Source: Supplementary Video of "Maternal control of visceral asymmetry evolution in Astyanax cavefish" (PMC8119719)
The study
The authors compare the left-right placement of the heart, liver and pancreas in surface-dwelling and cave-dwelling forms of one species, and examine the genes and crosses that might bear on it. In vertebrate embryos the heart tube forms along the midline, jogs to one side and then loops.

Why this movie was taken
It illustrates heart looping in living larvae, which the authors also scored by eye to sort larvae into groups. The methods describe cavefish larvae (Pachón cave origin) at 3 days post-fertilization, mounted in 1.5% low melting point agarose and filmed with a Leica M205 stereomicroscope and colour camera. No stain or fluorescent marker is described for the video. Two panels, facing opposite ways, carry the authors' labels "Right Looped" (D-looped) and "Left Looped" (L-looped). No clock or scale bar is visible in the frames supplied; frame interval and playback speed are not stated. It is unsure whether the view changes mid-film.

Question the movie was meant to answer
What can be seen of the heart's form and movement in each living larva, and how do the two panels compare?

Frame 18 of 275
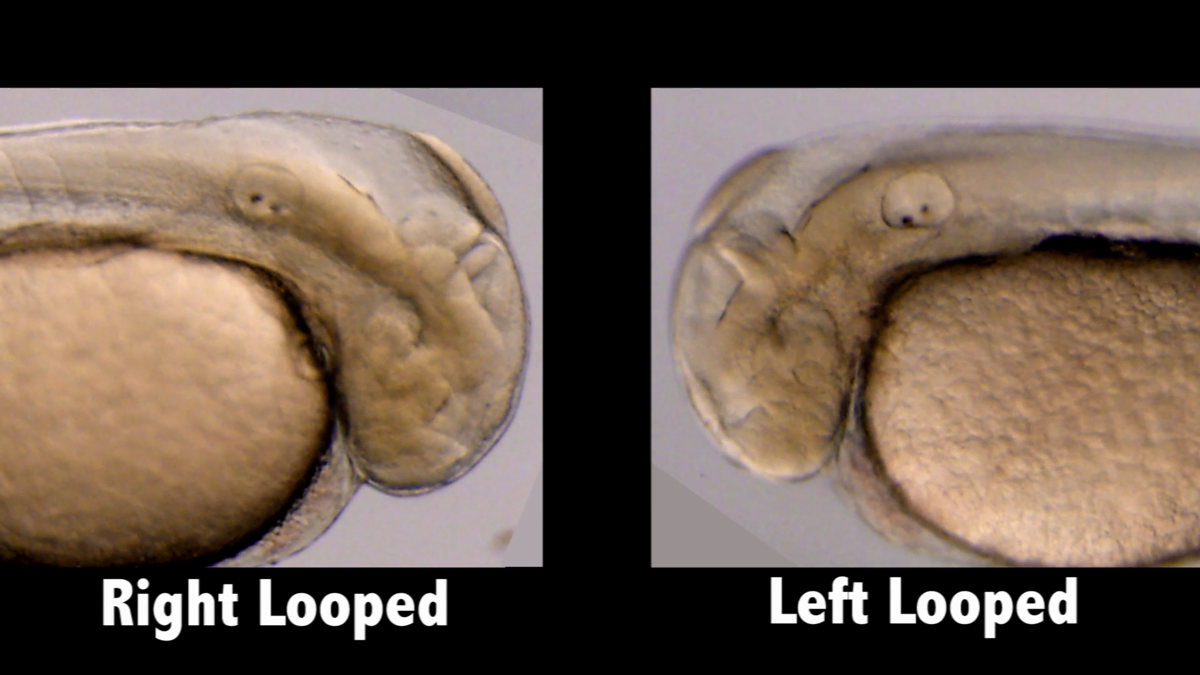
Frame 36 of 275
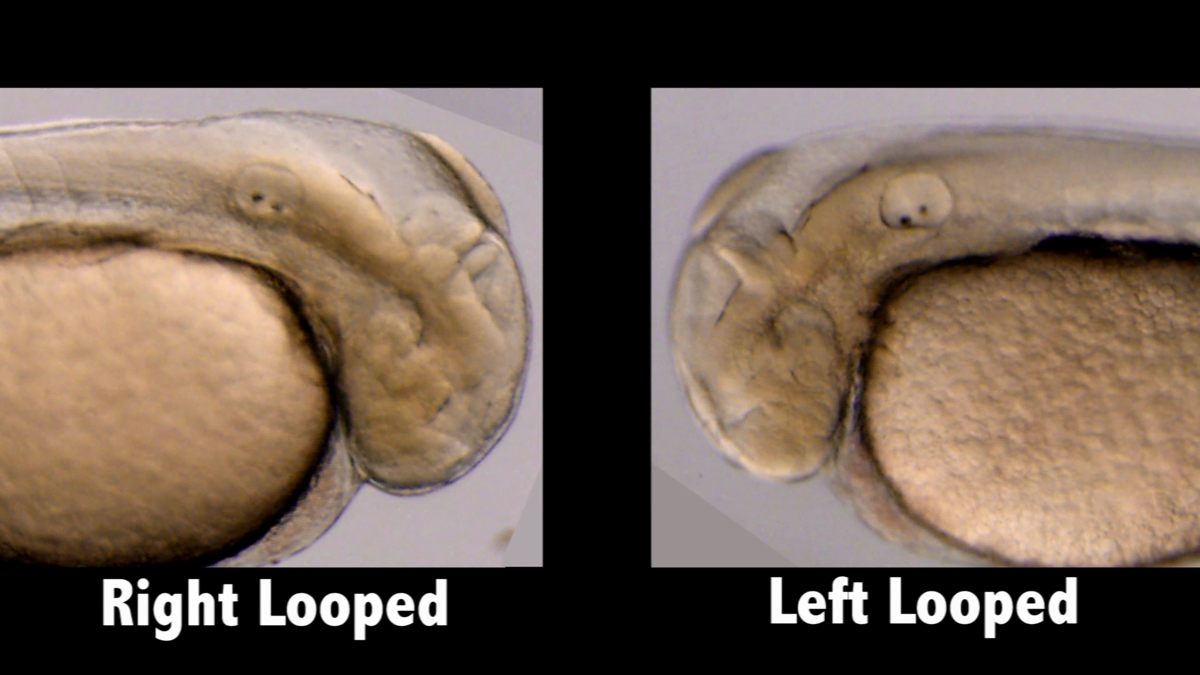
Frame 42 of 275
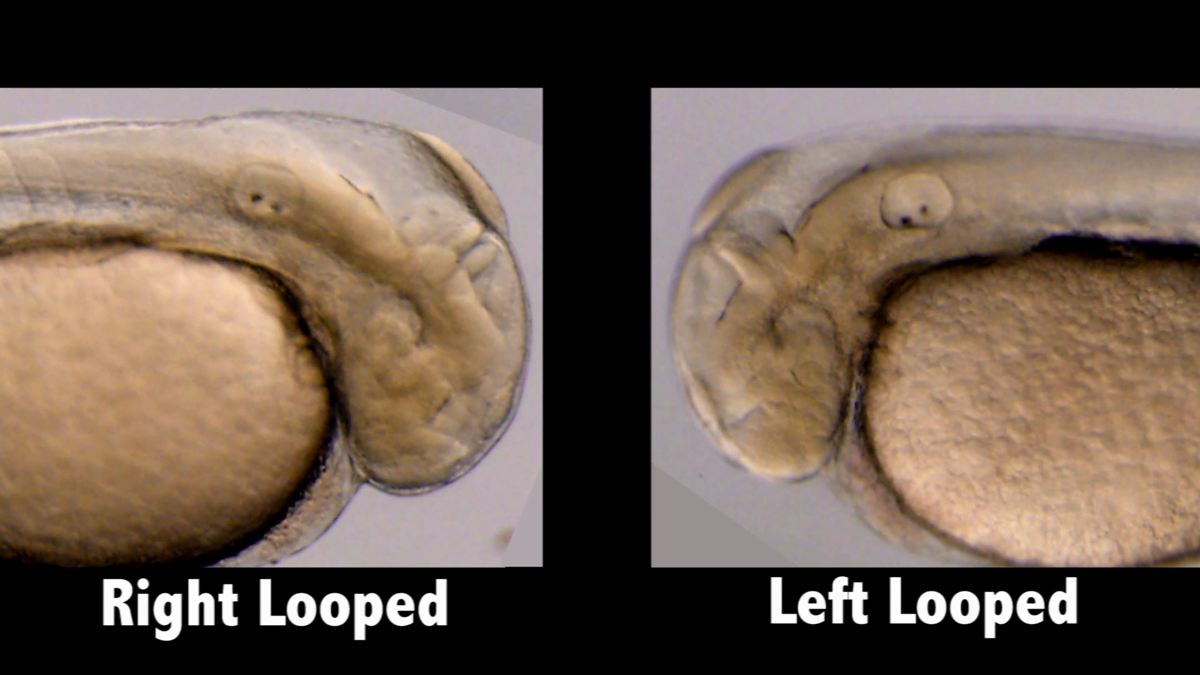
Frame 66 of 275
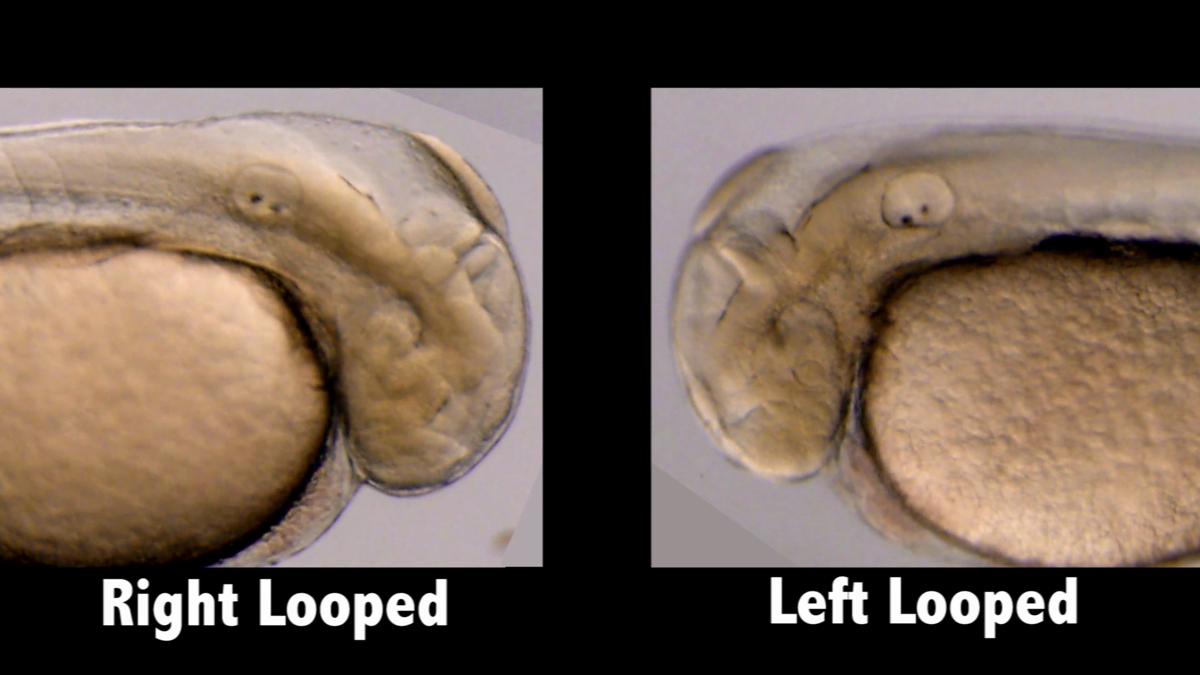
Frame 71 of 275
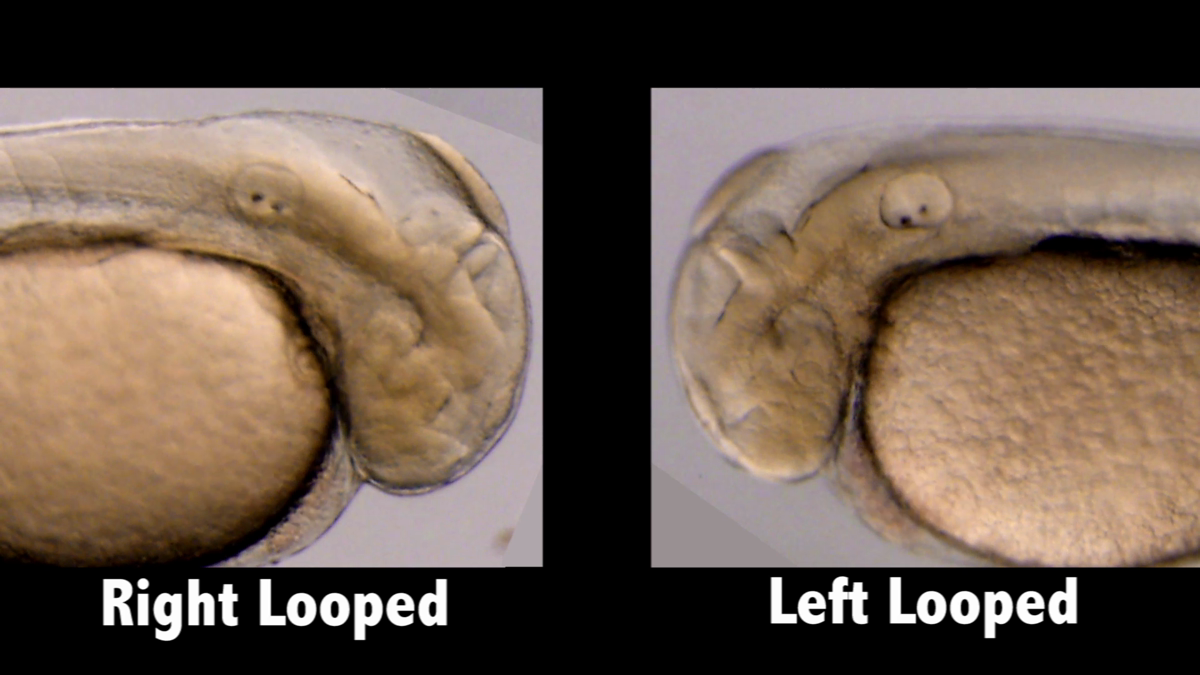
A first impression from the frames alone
The left-looped pouch cycles irregularly, more than shared uneven playback can explain. Seen: the pouch withdraws near frames 17, 64, 83 and 109, so its cycles last about 47, 19 and 26 frames. Its absences range from about 10 frames (64-73, 83-92) to about 30 or more (17-50, 109-138). Right-looped collapses in the same run are only 12-19 frames apart. With the right-looped beat as the clock, the three left cycles last roughly 2.9, 1.6 and 1.7 beats. Shared playback variation would cancel in that ratio, so the average of one to two hides a varying relation. Inference: the left-looped heart may beat irregularly, with skipped or variable beats. Some beats may not bring the pouch into view, or that panel may have its own dropped or retimed frames. This qualifies the notes' conclusion that uneven playback explains much of the variation. It is three cycles in one larva, so it is not evidence of a looping effect.

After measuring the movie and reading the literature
Irregular heartbeat is probably a filming-speed illusion
The left-looped fish heart seems to pause and once to run backwards while its blood keeps moving forwards, which fits a film sampled about once per heartbeat better than a truly irregular heart, although the frame rate needed to prove this is not given.

The true frame interval is unknown, so the cause cannot be tested directly; what follows separates what is seen from what is inferred, in one larva per panel.

The first reader's counts hold. The left pouch withdraws near frames 17, 64, 83 and 109, three intervals, while the right heart completes cycles every 11-19 frames. The varying relation is real as displayed. But the file is one 138-frame clip shown twice, and the last long absence is ended by the clip restarting, not by refilling.

The left heart is nearly still in four spans. Two are in the withdrawn state, where a real pause would be plausible; two are in mid-withdrawal and mid-filling, shapes passed quickly in other cycles. In frames 1-11 it goes backwards through the filling shapes and then forwards. All three heart regions tested show this in both copies, against negligible change in static tissue. It is one clear episode; a second is small, and the right heart shows none.

Meanwhile the blood moves on. Its texture changes in four of four holds as much as at other times, and correlation toward the heart beats seven control directions in nine of nine spans, including the backward one. The panel is thus neither frozen nor simply reversed. Flow is weakest in the hold at 124-137, and its speed could not be measured.

These signs fit stroboscopic sampling, about one picture per beat (inferred). The panels' advances rise and fall together even without duplicate frames, and over 12 frames not in proportion. Simulated regular hearts reproduce a left-only reversal in 28-61% of runs at 3-5% jitter, and never without aliasing or with true pauses.

Several results weaken this. Outside that jitter range the aliased model rarely fits. True pauses can also give the non-proportional relation. The intercept was marginal in the first ordinary fits and absent at lag 1. A brief real backward shape change was not tested.

Under aliasing the ratio argument fails, because a displayed cycle is not a beat. The movie's cycles should not be read as heart rate.

The paper gives no frame rate and measures no rhythm; its video and the figures opened concern loop direction, organ side and gene tests. Aliasing in live heart imaging is a known hazard. Time-stamped raw footage at 60 frames per second or more would settle it. I rate the finding a sampling artefact, about 75% likely, with a real pause about 13%.

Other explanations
1) Real pauses or arrhythmia in the left-looped larva, about 13%. For: 2 of 4 holds are in the withdrawn state; the negative intercept also arises with true pauses; flow is weakest in 124-137. Against: 2 of 4 holds are mid-movement, 1 clear backward run (0% in pause simulations), blood still moving in 4 of 4 holds. A brief real backward shape change, such as partial emptying and refilling, was not tested separately and would weaken the reversal argument.
2) Shared uneven playback alone, about 7%. For: advances co-vary. Against: predicts proportional advances and no reversal (0%).
3) Frozen or repeated frames in the left panel only, about 3%. Against: its blood changes in 4 of 4 holds. The 31 shared low-change steps show duplication of the whole composite; they do not by themselves rule out earlier edits to one panel.
4) Some beats not bringing the pouch into view, about 2%. Against: the slit and margin are also nearly still in holds.

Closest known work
Nearest: PMC7720908 (opened by passages) states that imaging moving samples is vulnerable to temporal aliasing and images 3-dpf zebrafish hearts. Same: undersampled live heart. Differs: method paper, other species. What is left as new is only a diagnosis of this particular video. PMC2664803 (opened by passages) measures zebrafish embryo heartbeat regularity from stereomicroscope video of caudal blood flow, the kind of measurement missing here. PMC8253201 and PMC9816872 (search entries only): zebrafish laterality; the openings shown do not link L-looping to irregular beating.

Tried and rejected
Left-panel freezing (blood changes in holds). Second half as replicate (it is a repeat). Blood stream as a clock: direction is measurable (9 of 9 spans), speed too noisy. Raw frame differences: dominated by encoding changes shared by both panels, so copies were averaged or cross-correlated. Phase co-variation driven only by duplicate frames: rejected, it survives their removal. Negative intercept as proof against pauses: rejected, pauses can produce it.

